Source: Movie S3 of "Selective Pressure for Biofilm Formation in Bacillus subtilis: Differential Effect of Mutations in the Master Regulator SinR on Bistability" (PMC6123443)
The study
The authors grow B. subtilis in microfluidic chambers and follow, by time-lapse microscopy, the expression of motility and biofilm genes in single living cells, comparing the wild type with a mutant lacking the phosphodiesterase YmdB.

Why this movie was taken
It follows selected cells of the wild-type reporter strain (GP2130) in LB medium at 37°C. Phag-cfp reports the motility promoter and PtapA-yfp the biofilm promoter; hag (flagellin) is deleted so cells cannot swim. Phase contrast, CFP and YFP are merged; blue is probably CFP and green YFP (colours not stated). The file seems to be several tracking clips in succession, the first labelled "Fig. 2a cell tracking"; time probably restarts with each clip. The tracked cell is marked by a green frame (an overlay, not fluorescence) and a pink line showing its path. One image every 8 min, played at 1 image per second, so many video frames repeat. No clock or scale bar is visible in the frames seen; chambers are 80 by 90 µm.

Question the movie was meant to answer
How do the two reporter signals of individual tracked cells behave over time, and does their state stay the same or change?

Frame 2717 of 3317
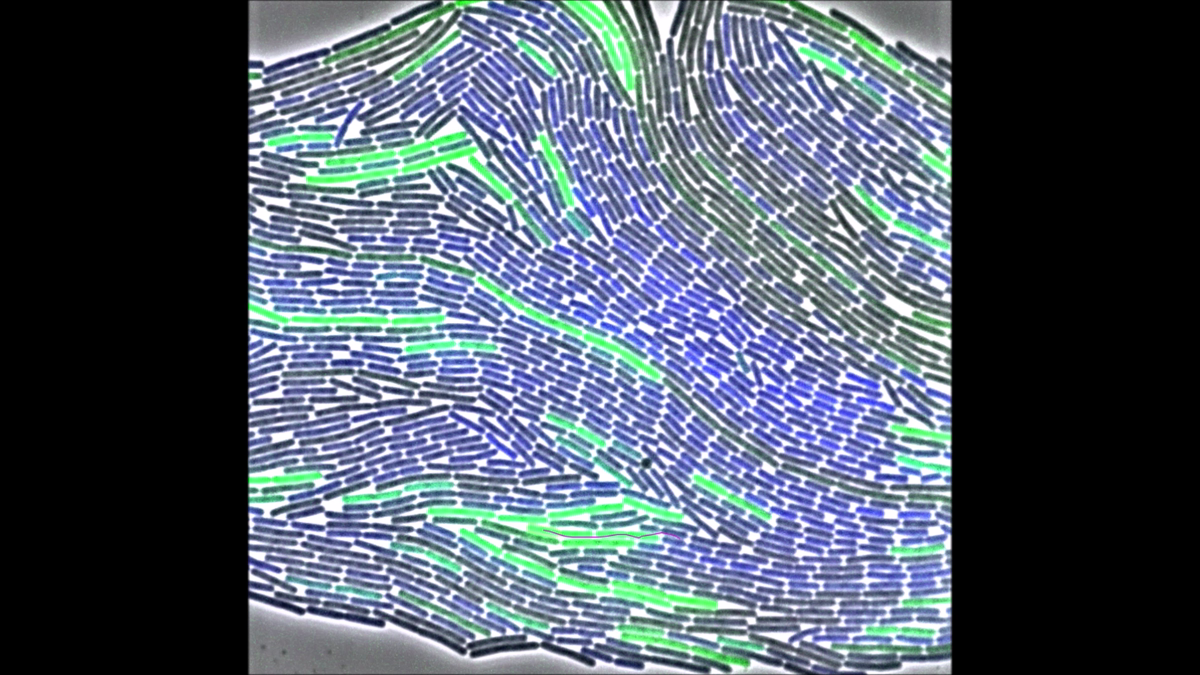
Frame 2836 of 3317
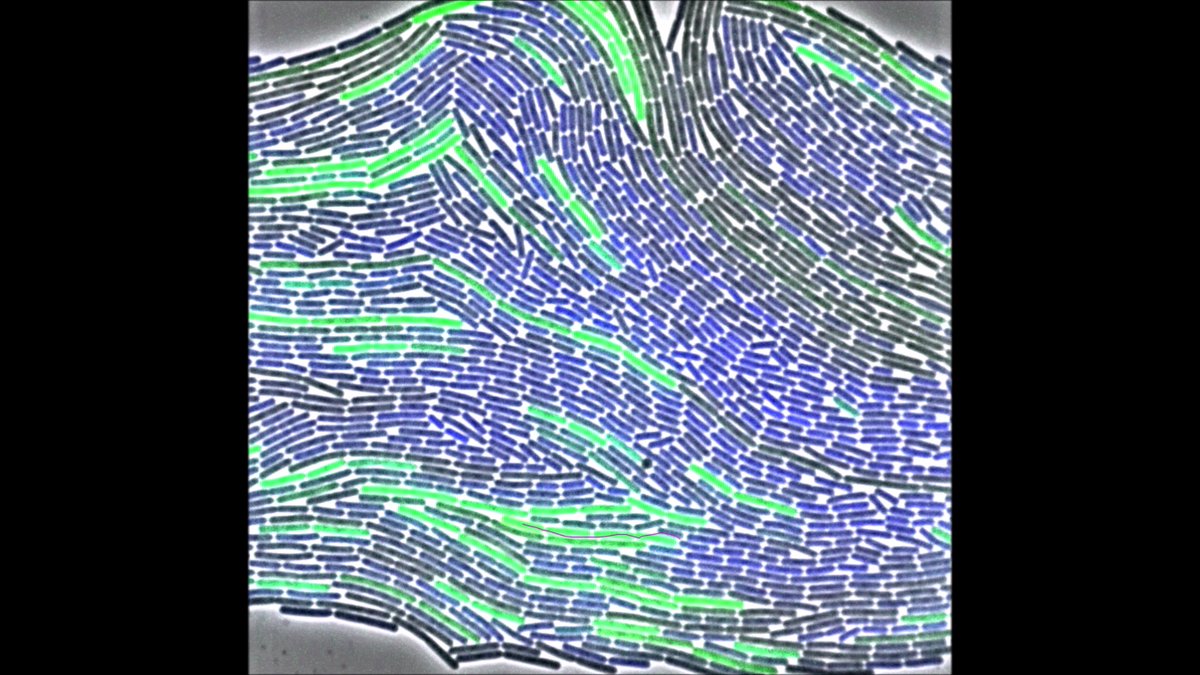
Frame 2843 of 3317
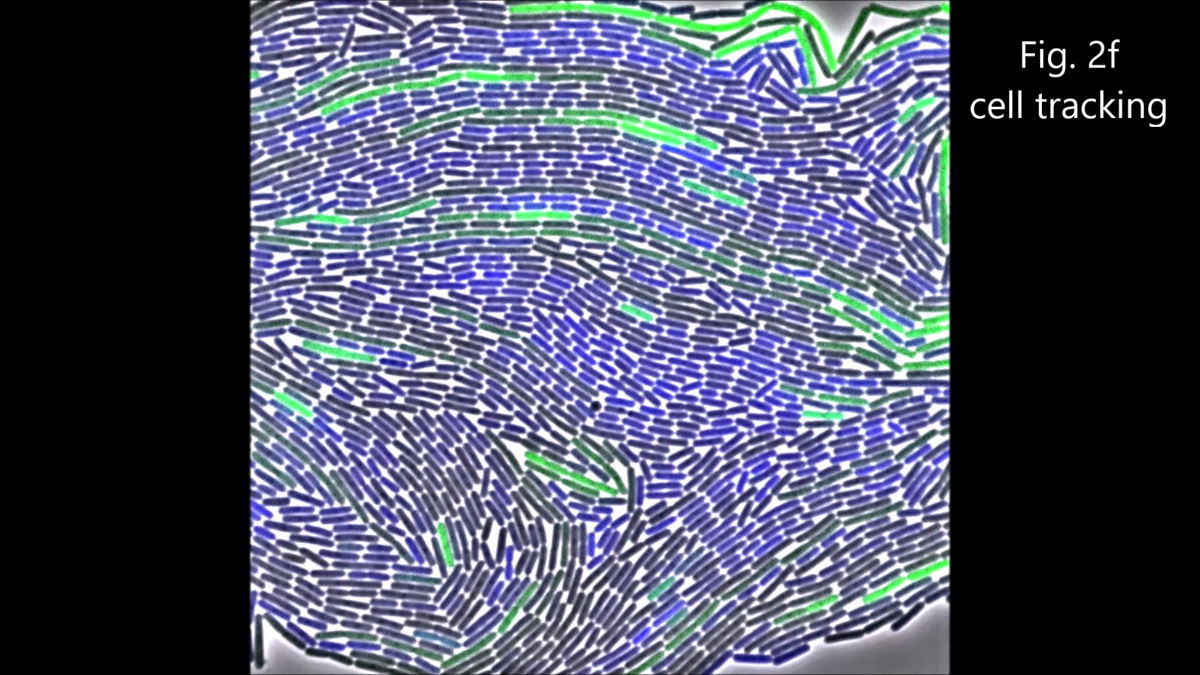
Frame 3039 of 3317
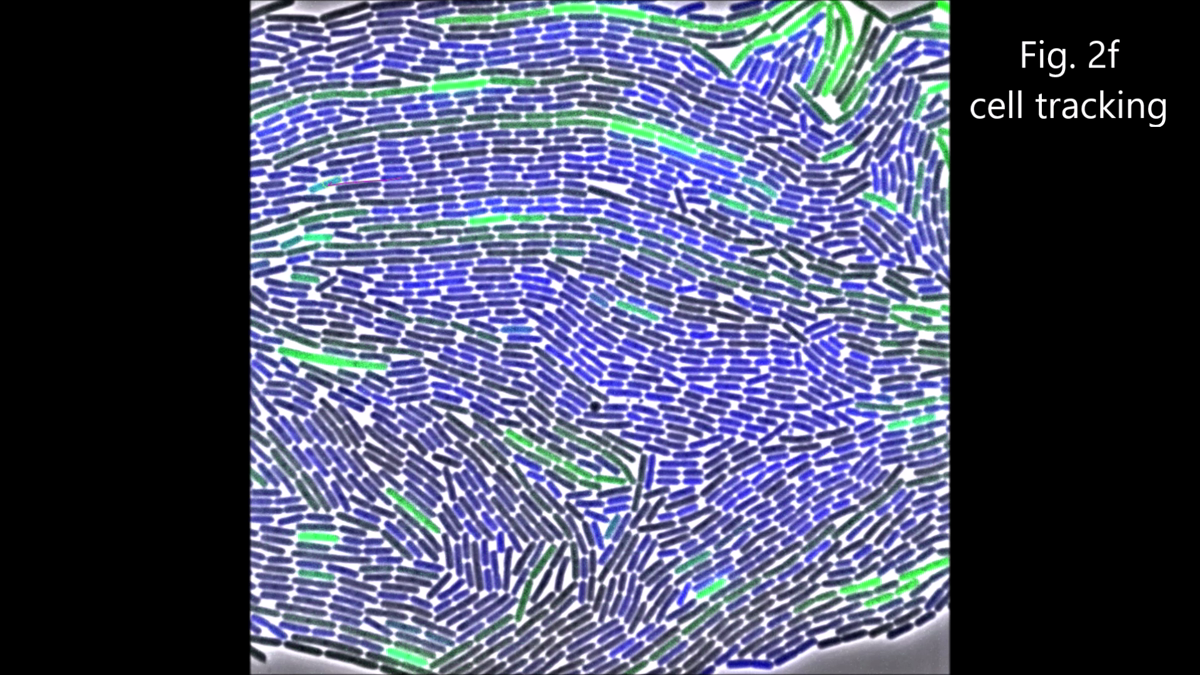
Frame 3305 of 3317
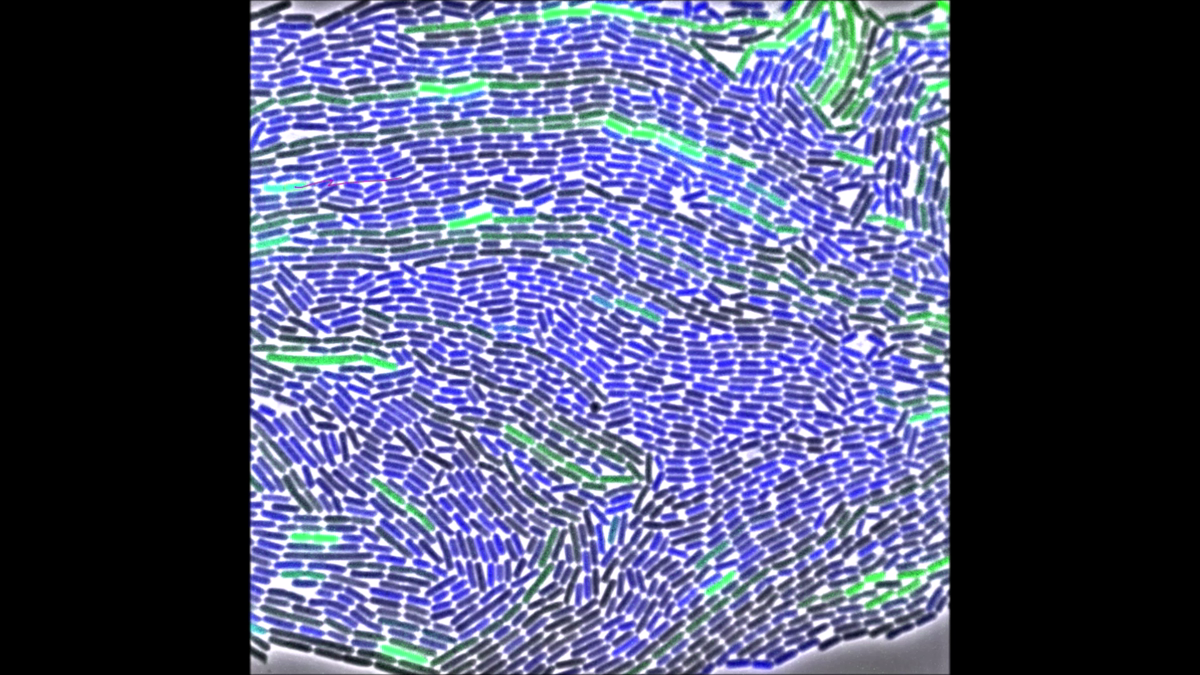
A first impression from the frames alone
Former matrix lineages seem to resist the colony-wide rise in Phag. While Phag signal climbs across most of this crowded chamber, many rods in files with faint residual PtapA stay dark beside Phag-bright neighbours. The old matrix band in Fig. 2e (2542-2833) looks the same: its PtapA fades next to an expanding Phag patch, yet its cells gain no clear Phag. Seen: low Phag tracks the old file, not the neighbourhood. Known: the SinR-SlrR complex represses motility genes. Inference: leaving the matrix programme may be followed by a refractory period in which residual SlrR or low SigD keeps hag off after tapA has gone quiet. This would be a memory of past state that the simple two-state picture lacks.

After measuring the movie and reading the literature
Former matrix cells rarely turn on motility gene
In one crowded chamber of soil bacteria, 36 of 39 dim cells whose biofilm-gene signal had faded stayed dim for the flagellin promoter over the next 100 minutes or so, against about 73 of 184 equally dim cells in which no biofilm signal had been detected.

Two limits come first. The result is measured in one field, and no test here separates a refractory period after matrix exit from an older, continuing hag-off state.

Bacillus subtilis cells choose between a motile programme (hag on) and a chained, matrix-making one (tapA on). The first reader saw that as the flagellin promoter brightens across a crowded chamber, files with leftover tapA signal stay dark.

The Fig. 2f clip shows the same field as Movie S1, without overlays. I segmented 1422 late cells and traced each back by optical flow, using blue minus red and green minus red as CFP and YFP proxies. Traced former cells sit on green files at early times. Of cells that were dim at frame 42, 36 of 39 with a tapA past were still dark 104 minutes later, against about 73 of 184 in which no tapA was detected. Matched for CFP at three times, former cells gained 12.2 and never cells 35.0, and 11 of 12 founder clusters agreed. The gap survived strict track filtering. Former cells behaved like cells still bright in YFP.

Results against a wide claim: 22 of all 63 former cells were not dark at the end; a looser definition gave P=0.6; the tightest matching left 5 cells and P=0.06. In the Fig. 2e field the old band looks dark beside the Phag patch, but tracking slipped: unfiltered former cells brightened, and 1 of 4 filtered cells was dark, no different from never cells.

The refractory reading is weak. Growth was about 1.25 doublings from frame 28 and almost nil after frame 47. Cells off longer did not gain more, and ended slightly darker. Future former cells were already rising less while YFP was high. Never-tapA cells are the largest class of final dark cells, 91 of 253. An inherited hag-off state, in which tapA comes and goes, explains all this. Residual SlrR is plausible and untested.

The source paper plots one cell leaving tapA with CFP flat (Fig. 2C) and makes no lineage comparison in the text read. Norman 2013 and Chai 2010, known from recall and a reference list but not opened, likely cover memory of the matrix state. What remains is a one-field count of a known kind of behaviour.

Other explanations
1. Heritable hag-off state that is older and broader than tapA; matrix history adds little. For: about 73 of 184 dim never-tapA cells stay dark; never cells are the largest class of final dark cells, 91 of 253 (former 41, active 53, other 68); growth-corrected CFP rise in the future former cells was already lower at frames 28-32 (1.86 v 2.76), when their YFP was still high; ymdB dark files by eye. Against: cells matched for CFP at three times still differ threefold, but matching covers only 96 min. About 60%; overlaps the best explanation.
2. Growth arrest freezes states. For: growth stops near frame 47, tapA output levels off near 43 even in active cells. Against: never-tapA dim cells switch on in the same interval. 30% as a contributor.
3. Position, oxygen, focus. Against: deficit within 80 px. 5%.
4. Display scaling, bleed-through, clipping. Against: checks. Raw channels unavailable. 5%.
5. Tracking slippage. Likely in clip 2e; in S1 the effect survives filtering. 5-10% in S1.

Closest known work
Nearest opened: PMC6123443 (source): Fig. 2C, one cell that leaves tapA and stays hag-off. Same phenomenon; what is left as new is a one-field count by lineage history (36 of 39 v about 73 of 184) and the matched comparison. PMC6282208 (opened by keyword): commentary, bistable switch only. PMC11187747 (opened by keyword): EPS-burst model with memoryless start and memory in duration; no hag comparison in passages read. PMC13277317 (opened by keyword): nothing matching in passages read. PMC10134886, PMC12270306: abstracts in search only. Not opened, found in a reference list: Norman 2013 PMC4019345, Chai 2010 PMC2854391 and PMC2998389; from recall, they establish memory of the chained matrix state and an SlrR switch that represses motility genes. They may already contain the post-matrix result; that was not checked.

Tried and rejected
Clip 2e quantification: conflicting (P 0.02-0.98), 4 tracks after filtering with 1 of 4 dark, no deficit. Recovery with time since tapA switch-off: gain rho=-0.04, P=0.74; final CFP rho=+0.27, P=0.03, meaning earlier-off cells end darker, opposite to a wearing-off refractory period. Growth from spread of tracked points: inconsistent, replaced by flow divergence. In unfiltered former cells YFP fell faster than growth dilution between frames 33 and 42, a sign of some slippage or YFP loss; filtered tracks were therefore used as a check. ymdB cells were not measured.

